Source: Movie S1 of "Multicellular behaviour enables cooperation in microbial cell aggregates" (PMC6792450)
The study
The authors combine a computational model with imaging of two marine Vibrio splendidus strains, 12B01 and 13B01, that degrade the polymer alginate with secreted alginate lyase. 13B01 was chosen as the stronger enzyme secretor. They ask how enzyme secretion and cell behaviour relate to aggregate structure and growth.

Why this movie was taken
To follow single cells in and around aggregates of 13B01. Cultures were grown in minimal medium with about 0.075% low-viscosity soluble alginate, shaken at 25°C; subsamples were put in clear-bottomed 96-well plates and imaged live. Cells were stained with SYTO9, a DNA dye, so the single colour (shown cyan) should mark bacterial cells; the movie legend does not name the stain. One panel. Playback is stated to be twice real time; the frame interval is not given and no clock is printed. A scale bar is drawn at lower left, but its length is not stated. The strain comes from the supplement's legend; no label in the frames confirms it.

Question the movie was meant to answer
What do individual cells on and around the aggregates do over time?

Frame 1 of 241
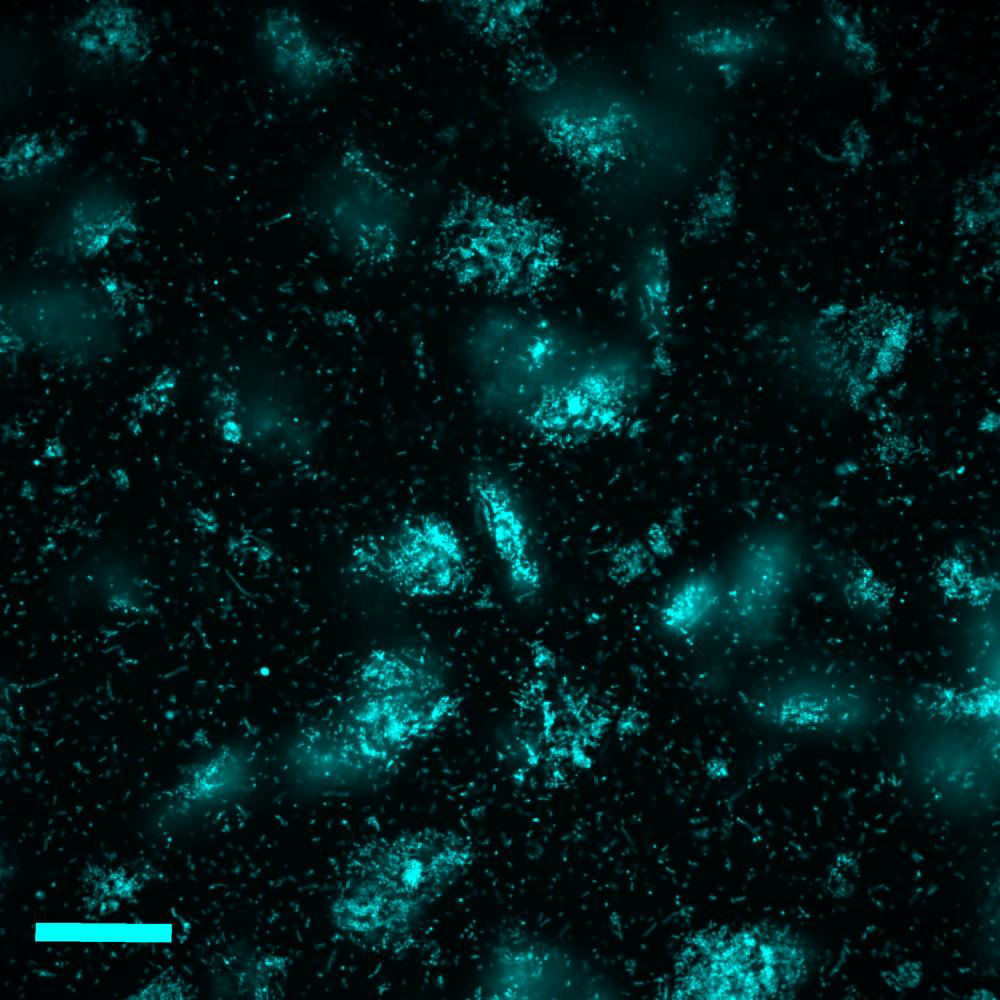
Vibrio splendidus 13B01 lives on alginate, a polymer too large to take up intact. Its cells secrete alginate lyase, which cuts the chains outside the cell into oligomers small enough to import. These products diffuse, so a lone cell probably loses much of what its enzyme releases, whereas crowded neighbours can capture one another's. Crowding also brings competition, and a strong secretor may release enough sugar to feed cells outside the group. The movie asks how individual cells divide their time between the two settings: whether they stay fixed in aggregates, move within them, or come and go.

At this moment the population is already split. Dozens of aggregates of varied size, some rounded and some elongated, sit among many dispersed single cells. The aggregates are porous: in the large rounded one, cells form clumps and strands around cell-poor pockets. Those pockets could hold fluid, unlabelled alginate or secreted matrix, since the presumed SYTO9 signal reports only DNA. A few aggregates have densely packed cores, while hazy patches are cells above or below focus, so the groups are three-dimensional. Some dispersed cells appear as short rods or longer streaks, which could be elongated cells or swimmers blurred during exposure; one frame cannot show motility.

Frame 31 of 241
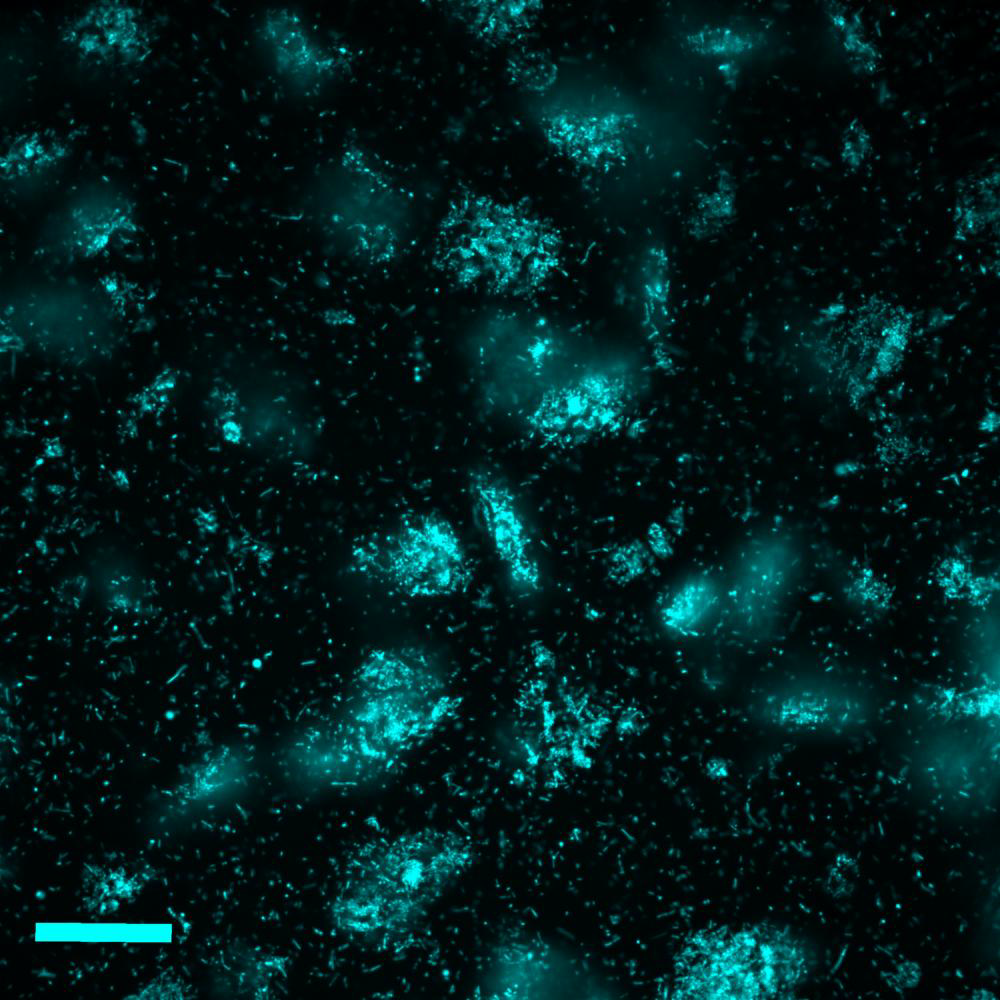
The population behaves as two mechanically different groups: cells in aggregates are held in place while cells in the surrounding fluid wander. The large aggregates keep their outlines, clumps and cell-poor pockets, so most of their cells must be tethered to one another, to matrix or to the well bottom; a DNA stain cannot tell which. Between them, the arrangement of dispersed cells is entirely replaced. Followed from frame to frame, these cells take short steps with no memory of direction and no shared drift, which is passive diffusion rather than swimming or flow. Very fast swimmers that cross the view between frames could escape notice.

Some streaks from the first frame are elongated cells or short chains: two, left of the central aggregates, persist at similar length while tilting and bending slightly. They barely travel, as expected for jostling with a weak attachment. A bright round body nearby wanders about one body diameter. The signal rises by about a tenth in aggregates, free cells and background alike, so it reflects staining or display rather than growth. No aggregate visibly grows or breaks up.

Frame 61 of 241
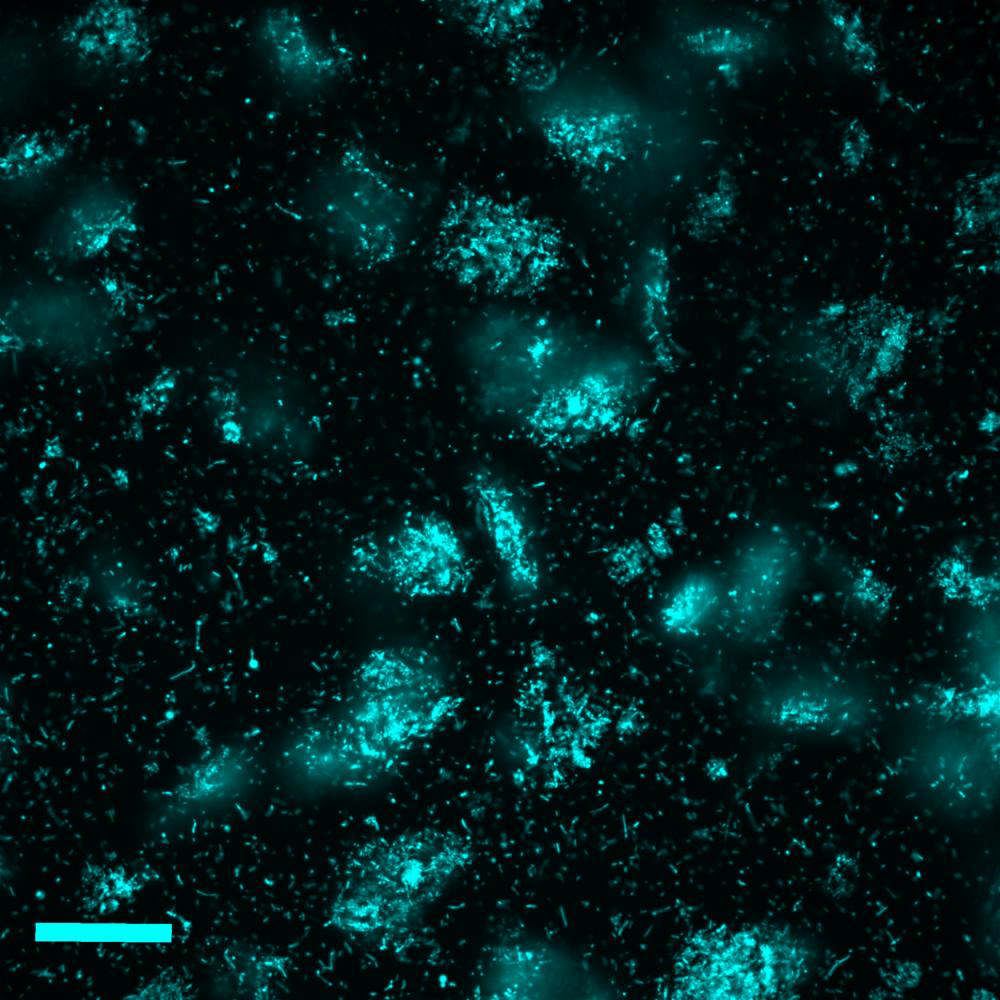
The aggregates go on holding their cells, while passive wandering brings a few dispersed cells into contact with something solid. Clumps and gaps in the large rounded aggregate remain recognisable, so there is no sign of wholesale turnover.

A short rod drifts up to the bright round body, touches it by one end around frame 39 and stays there to frame 61, swinging about the contact while the body itself moves. That is better explained by end-on attachment than by overlap. At the margin of an elongated aggregate with a bright core, a pair of short cells that had been wandering nearby appears to drift in and comes to rest against the edge at about frames 48-58. Both look like capture by chance encounter, since neither approach is directed.

The two elongated bodies left of centre stay nearly in place while their tilt swings back and forth, and the lower goes from almost straight to distinctly bent. Because bacterial walls are stiff, this may be a chain of unseparated daughters flexing at its junctions, though a DNA stain does not show the septa. Over the hazy aggregate at the right edge, sharp short rods keep changing places in similar numbers, so they are mostly free cells passing above or below it.

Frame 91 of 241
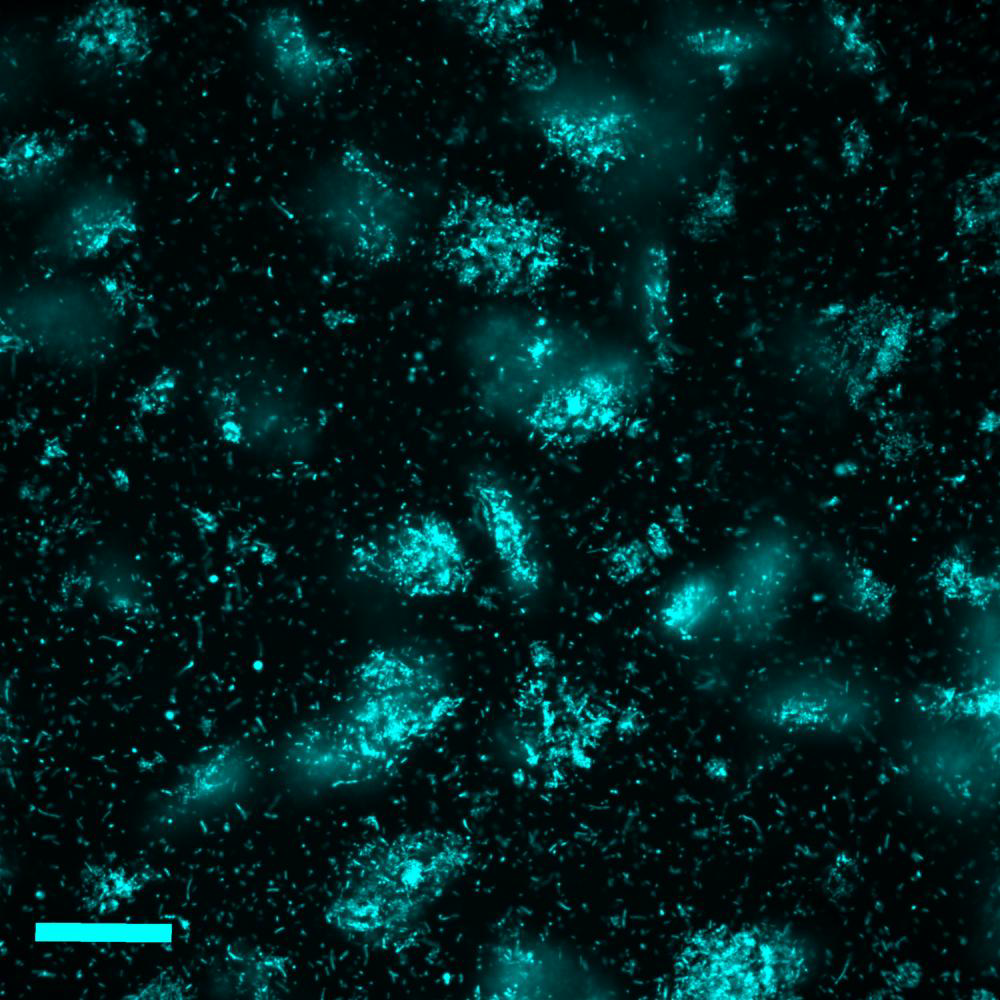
The aggregates still hold their architecture, and the visible action remains with loosely held cells, one of which now lets go. The rod attached to the bright round body stays on it until about frame 71, then lies across its edge and separates by about frame 80. Its contact therefore lasted some 35 frames, too long for a chance overlap of two wandering objects. A faint rod hovers just beyond the body afterwards, probably the same cell tilted out of focus. The pair of short cells at the margin of the elongated aggregate with a bright core stays against the edge, changing its angle repeatedly, so it is held loosely beside a resident rod that hardly moves.

The lower of the two elongated bodies left of centre first shows as a bright, bent line, then swings steeper and fades until only a short segment near its upper end remains sharp. It has most likely pivoted out of the focal plane rather than shortened, which strengthens the case for a flexible, loosely held chain or filament.

A second compact, bright body, at first only a faint disc between the elongated bodies and a small cluster above, sharpens with little sideways movement, so it has settled into focus rather than swum in. The DNA signal cannot say whether these round bodies are rounded or dying cells, or tiny clumps.

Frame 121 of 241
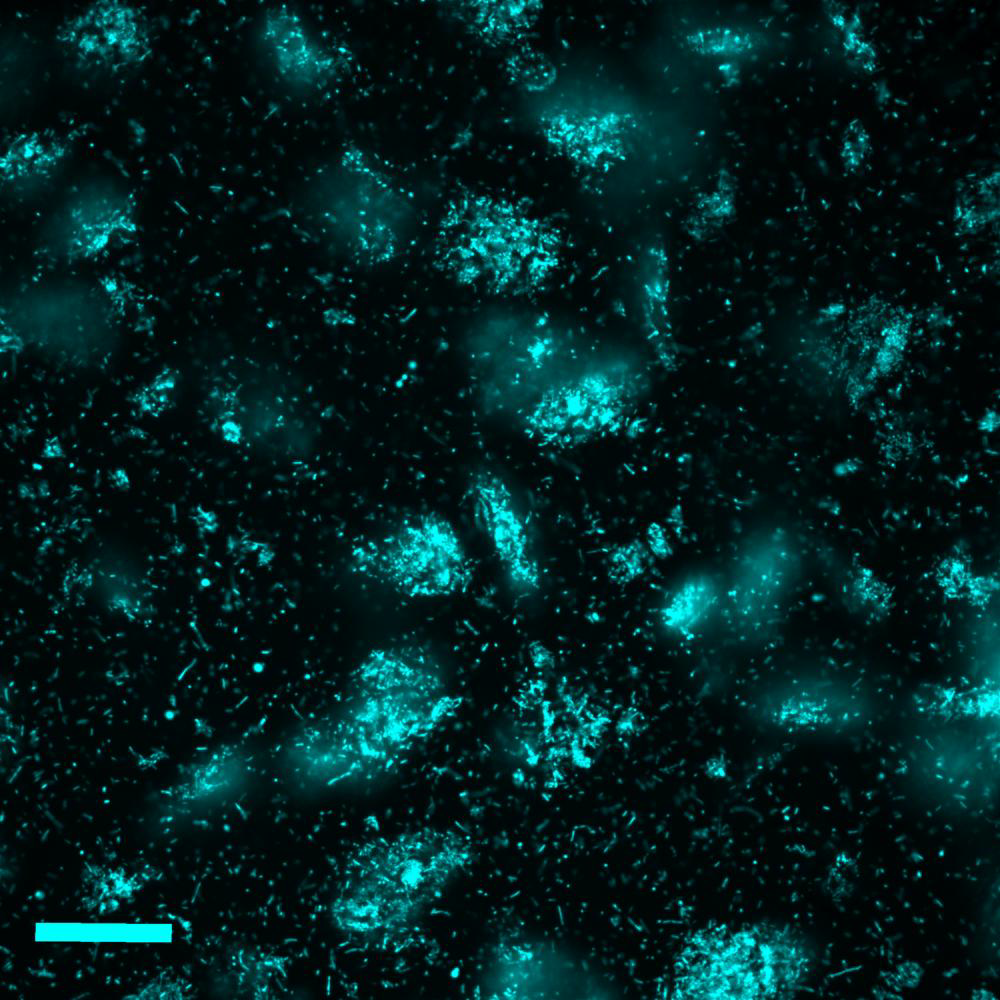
A margin now visibly releases cells: the pair of short cells that had rested against the elongated aggregate with a bright core stays in touch until about frame 98, is separated by a gap from about frame 100, and by frame 120 has come apart into two units wandering in the fluid. The resident rod beside it does not move. Loose contacts at an edge can therefore reverse while the aggregate stays intact, and the slow, undirected departure needs no swimming.

The elongated body that had seemed to shorten is still long: the lower of the pair left of centre gradually shows its full length again, ending as a sharp, nearly straight, tilted line close to where it began. A cell cannot regrow that quickly, so it pivoted back into focus, and its limited travel favours a loose tether. A long rod lying along the lower edge of the large elongated aggregate, in view almost from the start, rocks there too, as a loosely held resident.

The second compact body wanders about one diameter away from the central aggregates, the largest jiggles with little net travel and the lowest does not move at all. That mismatch argues against a stage shift or bulk current and suggests that only the lowest is anchored. Farther up, a small group of bright spots sharpens into a row of three, perhaps a linked group turning into focus.

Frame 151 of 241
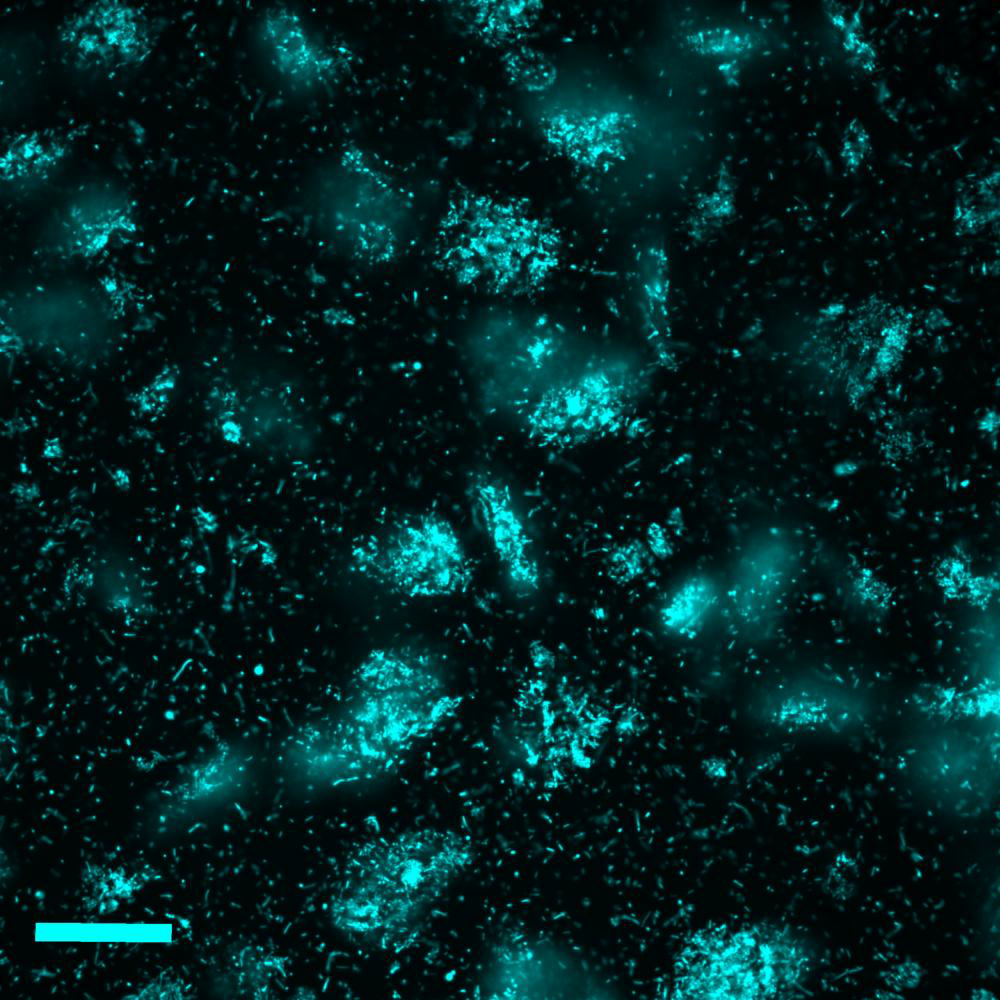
Tethering now looks less like an all-or-none choice: some cells seem held at one end while the rest stays free. Below the small cluster left of the central aggregates, a long, thin body that has lain there since the first frame becomes sharper. Its upper end stays close to the cluster while its lower end swings from one side to the other. That pattern fits a filament or chain anchored to cells or matrix and rocked by the fluid, although no contact between its end and the cluster is resolved.

The row of three bright spots turns steadily from steep to nearly level while keeping its order, supporting the idea that it is one linked unit. The lower elongated body briefly lies almost flat, swings back and ends bent like a hook, as a flexible chain would; the upper one becomes faint, probably by tilting out of focus. The wandering compact body changes course and moves about one and a half diameters toward the small cluster, a turn that fits diffusion better than drift. Aggregate architecture is unchanged, with no visible shedding or mass recruitment.

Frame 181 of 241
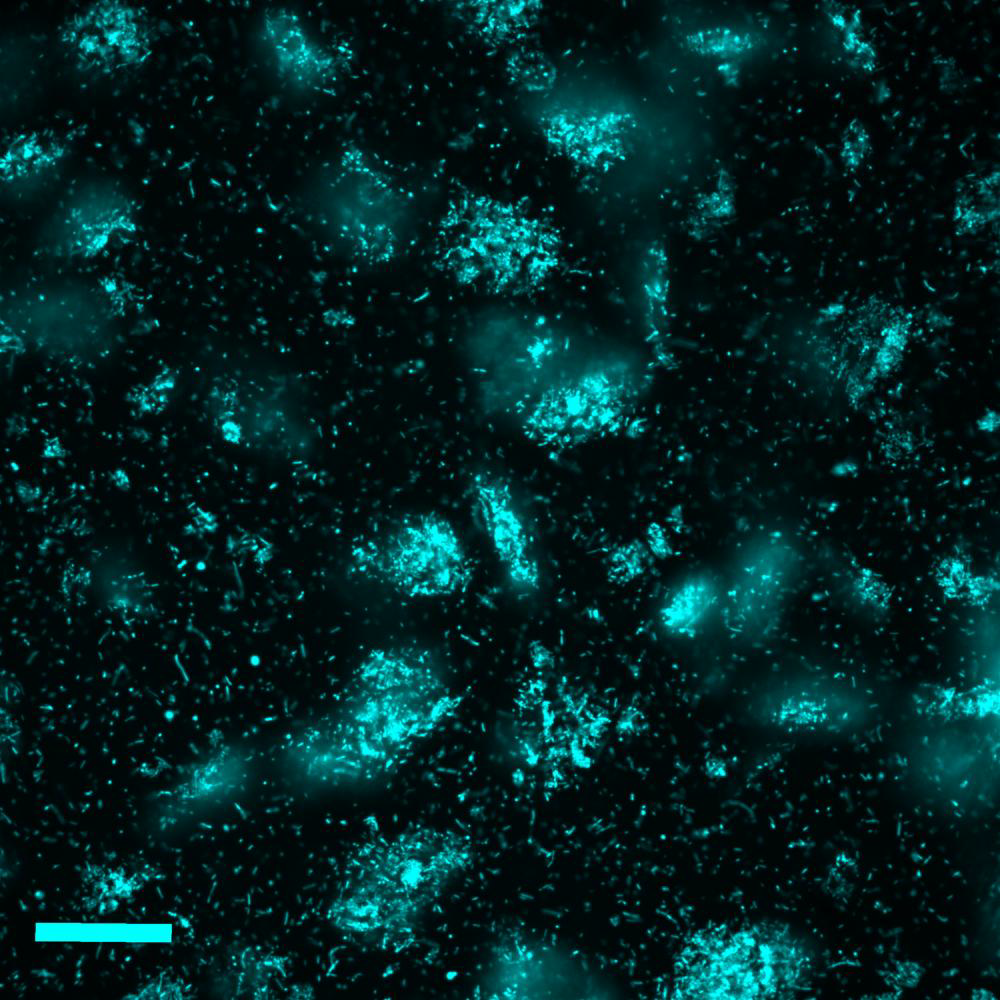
The long bodies keep bending and pivoting in place, so the loosely held fraction is still being jostled without changing its contacts. The lower of the pair left of centre straightens from its hook and swings to the opposite tilt early on. It then mostly alternates between straighter and bowed shapes around that angle. The upper one, recently faint, returns as a curved arc, confirming that it had only tilted out of focus. The body below the small cluster stays beside it through repeated small swings, which makes chance overlap less likely, though it does not reveal the anchor.

The second compact body now goes back and forth with little net travel, while the largest round body moves more than its own diameter toward the small cluster before turning back slightly. The lowest stays fixed. Roles thus swap between the two movable bodies, as expected if both diffuse freely and only the third is anchored. The aggregates keep their architecture while the short cells around them go on wandering.

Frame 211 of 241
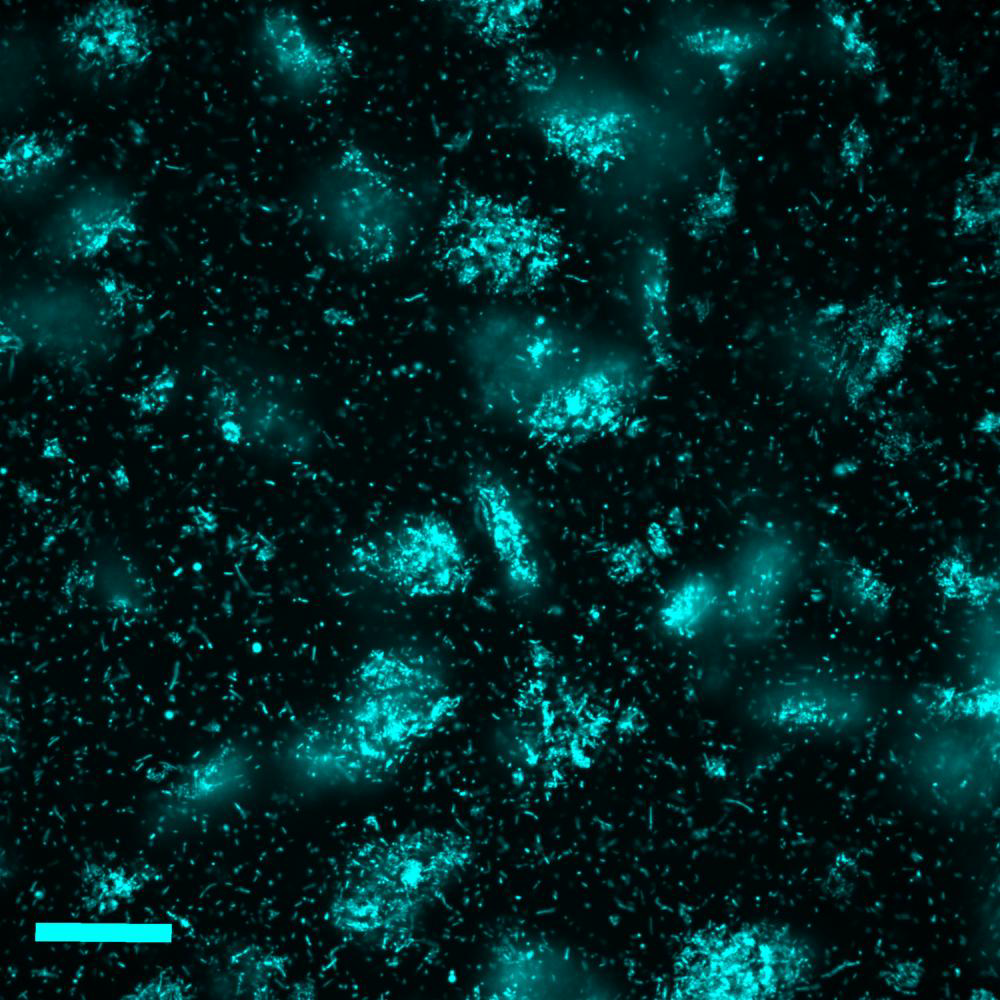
The loosely held cells keep rocking around their contacts, and a new one comes into view at an aggregate margin. From about frame 190 a thin, curved body shows faintly beside the left edge of the rounded central aggregate, and by the end it is sharper and slightly hooked. It may be a resident tilting into focus or a new arrival, since nothing distinct was there before.

The lower elongated body left of centre flips its tilt early, then bows and straightens on that side and ends steep. Repeated reorientation with almost no travel fits jostling of a tethered, flexible chain or filament better than swimming. The body below the small cluster again keeps its upper end near there while its free part changes angle and curvature, which strengthens the case for attachment at one end.

The largest round body continues toward the small cluster, by about one and a half diameters; the second shifts only slightly and the lowest stays fixed. The two movable bodies have taken random steps of very similar size, and their spread grows as diffusion predicts, so neither motility nor flow is needed to explain them. Meanwhile, the aggregates' clumps and gaps persist.

